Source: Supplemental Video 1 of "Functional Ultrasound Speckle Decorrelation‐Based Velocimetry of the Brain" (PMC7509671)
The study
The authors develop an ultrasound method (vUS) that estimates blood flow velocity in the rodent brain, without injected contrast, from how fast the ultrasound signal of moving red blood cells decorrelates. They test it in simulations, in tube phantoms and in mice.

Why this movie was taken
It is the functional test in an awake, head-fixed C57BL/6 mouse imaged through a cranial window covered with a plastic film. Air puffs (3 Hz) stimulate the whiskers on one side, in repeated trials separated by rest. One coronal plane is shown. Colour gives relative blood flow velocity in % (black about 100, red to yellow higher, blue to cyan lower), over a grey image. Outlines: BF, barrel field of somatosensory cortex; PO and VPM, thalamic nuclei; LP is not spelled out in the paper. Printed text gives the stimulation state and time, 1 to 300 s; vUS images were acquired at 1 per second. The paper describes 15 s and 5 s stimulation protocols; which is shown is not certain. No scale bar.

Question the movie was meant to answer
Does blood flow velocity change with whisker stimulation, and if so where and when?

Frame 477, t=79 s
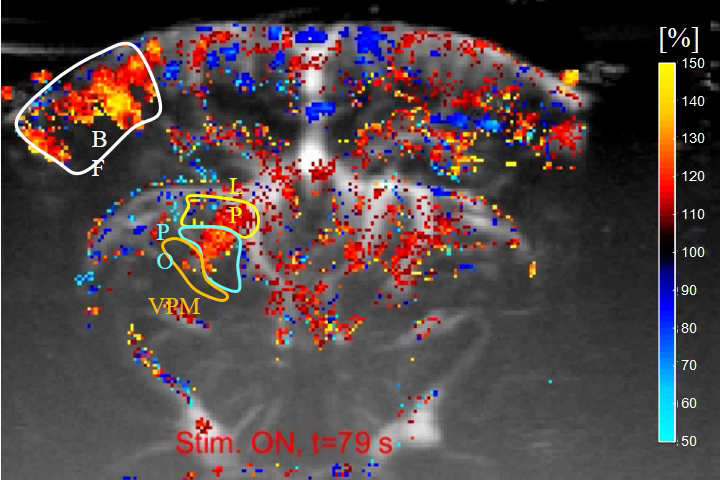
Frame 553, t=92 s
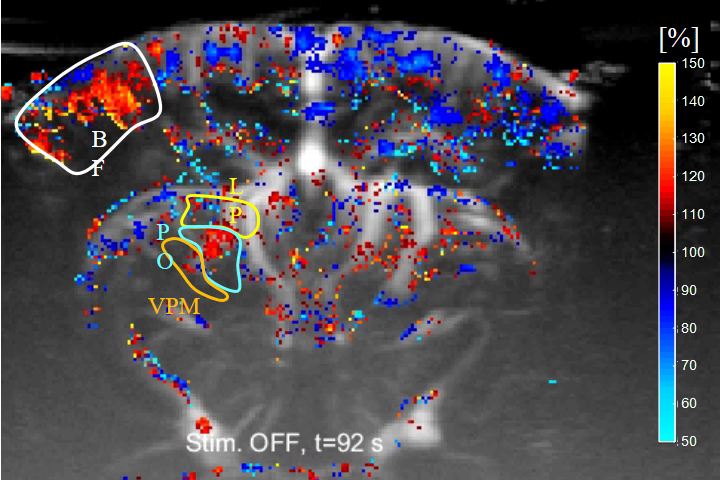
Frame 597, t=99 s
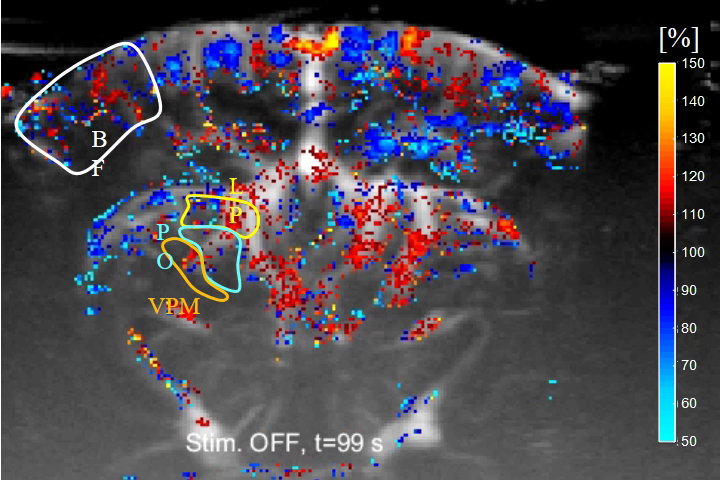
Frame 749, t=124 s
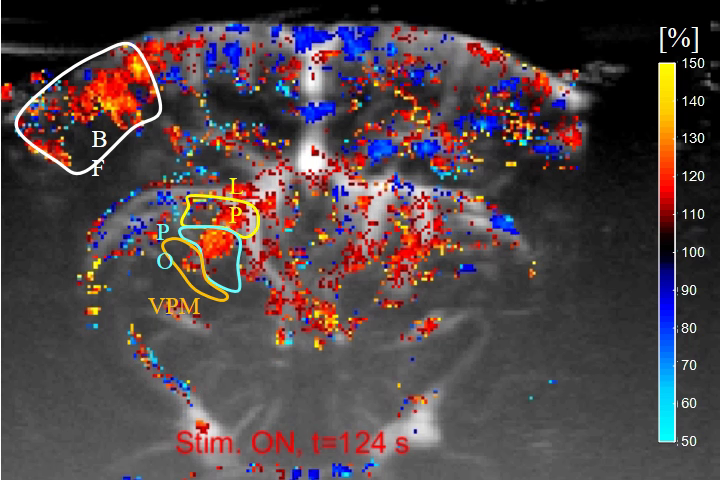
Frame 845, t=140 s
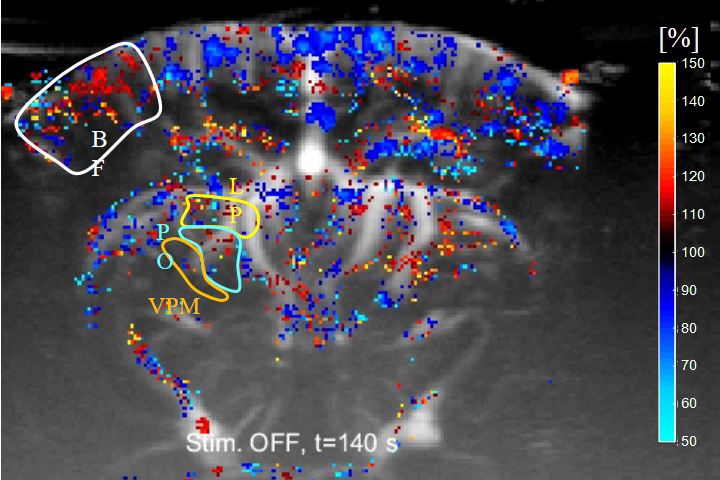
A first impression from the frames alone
The higher-order whisker nucleus raises its blood flow in every bout while the main whisker relay stays almost flat. Seen: in all six bouts red cells speed up in a compact dorsal PO patch, usually continuous with medial LP, while the adjacent VPM outline shows only scattered pixels. Established: VPM is the main ascending whisker relay, so a strong BF response with a quiet VPM is unexpected. Inference: PO may have stronger neurovascular coupling or receive cortical feedback and arousal drive. Alternatively, VPM vessels are poorly sampled, its neurons adapt to 3 Hz puffs, or the atlas outline is shifted so that the 'PO' patch partly covers VPM territory.

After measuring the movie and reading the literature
Quiet whisker relay is mostly unmeasured
In one mouse, blood sped up along a vessel in thalamic area PO in six of six whisker-puff bouts, while the relay nucleus VPM looked quiet; but about 62% of the visible VPM outline never returned a velocity, so the movie cannot say whether VPM as a whole responds.

Whisker puffs speed blood flow in barrel cortex and in a compact thalamic patch. The first reader noted that the patch lies in the outlined higher-order nucleus PO while the main relay, VPM, looks almost flat. The PO half holds: sampled PO voxels rise 14.6 to 18.4 points in six of six bouts, and no PO-shaped area placed elsewhere in the deep brain matches that (0 of 3,116).

The VPM half cannot be judged. About 62% of the visible VPM outline (516 of 837 pixels) is never coloured in 455 kept frames. Measured voxels elsewhere flicker around baseline, so I infer these have no velocity estimate. They lie on darker Doppler background, and the empty zone also fills ventral PO. The method drops poor-quality voxels and flow slower than about 1 mm/s, so capillary beds are probably lost; that is inference.

In the measured 38%, VPM rises in six of six bouts by 6.4 points on average, but this is weak evidence for a VPM response. It beats other deep tissue on the same side in five of six bouts, and 9.4% of similar areas elsewhere do as well. Two results also count against missing data as the whole story: sampled PO exceeds sampled VPM almost threefold, and the gap persists at equal Doppler brightness (16.4 against 6.2 at grey 90 to 110).

That gap need not mean two nuclei behave differently. The active part is an oblique band that looks like a single vessel, and the paper calls it a blood vessel flowing through PO and VPM. Sampled ventral PO rises only 6.6, like VPM. Shifting the outlines 14 pixels medially and 7 to 14 upward would make VPM the stronger responder, though smaller or other tested shifts leave PO ahead. Whether they are misplaced is unknown.

The pattern is already plotted. Fig. 4d and Fig. S5 show the bright band ending at the VPM border with scattered weak dots inside; S6a1 shows a similar band in another recording. The text does not remark on the contrast. Outside work speaks against a silent VPM: puffs activate VPM and Po by fMRI in awake rats (PMC12284883), and VPM neurons in awake mice respond robustly (PMC11978071).

Seen: a strong PO vessel response and a weaker, barely sampled VPM. Untested: whether the nuclei differ, and why. The next step is registered outlines with valid-voxel counts.

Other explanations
1. Misplaced outlines (about 35% as a contributor). Moving both outlines by (14,-7) or (14,-14) px makes VPM 14.4 or 16.6 and PO 11.8 or 11.4, while (7,-3) leaves PO ahead, 16.2 v 8.7, and (7,7), (14,0) and (0,-14) also leave PO ahead. The reversing shift is about 0.2-0.3 mm if the figure scale bar is 1 mm (assumed). The movie's outlines differ in shape from Fig. 4d's. No error of this size is shown.
2. Dorsal PO truly has a larger haemodynamic response, by cortical feedback or arousal (about 20%). For: PO 6/6 and far above placements elsewhere; gap survives brightness matching; barrel cortex inhibition attenuates POm responses (PMC11978071). Against: ventral PO is no higher than VPM; VPM units respond robustly to air puffs. Feedback and arousal are untested here.
3. VPM silent from adaptation to 3 Hz (about 5%). Not testable with most of VPM unmeasured. Sampled VPM tracks the stimulus weakly, best at a 4-5 s lag against about 1 s for PO, with no early peak followed by decline.
4. Motion or display artefact producing the PO patch (under 3%): lateralised, 6/6 bouts, and plotted from velocity data in Fig. 4d-f.
5. The band is a feeding or draining vessel for a wider active area, possibly including VPM (about 40%, compatible with the best explanation; flow direction not shown).

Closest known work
Nearest: PMC7509671 (source, opened): Fig. 4d and S5 already plot PO strong and VPM sparse; left over is only the coverage count and the brightness-matched comparison. PMC12284883 (opened, passages): awake rats, whisker pad air puffs, fMRI significant in both VPM and Po; differs in species and signal. PMC9075615 (opened, passages): anaesthetised rats, air puffs, VPL, VPM, LPMR and POm all active. PMC11978071 (opened, passages): awake mouse units, VPM robust to puffs, POm depends on cortex; no blood flow. PMC12007538 (opened, passages): awake mouse fUS; no whisker test in the passages read. Abstracts only: PMC11246487, PMC12796580, PMC4917531.

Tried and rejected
My first reading, that measured VPM clearly responds too, was weakened: 5/6 bouts above background, 9.4% of placements and 5.4% of time shifts match it. Missing data as the sole cause of the gap: rejected by brightness matching. Edge spill-over as sole source of the VPM rise: rejected, pixels at least 10 px from PO rise 6.0. Coverage cut-off: no effect. Saturation: 0.06% of decoded values reach 148. Counting uncoloured pixels as no change gives VPM 2.4 and is misleading. Failed runs: a check left no output and was redone; a check stopped midway and was completed in a check.

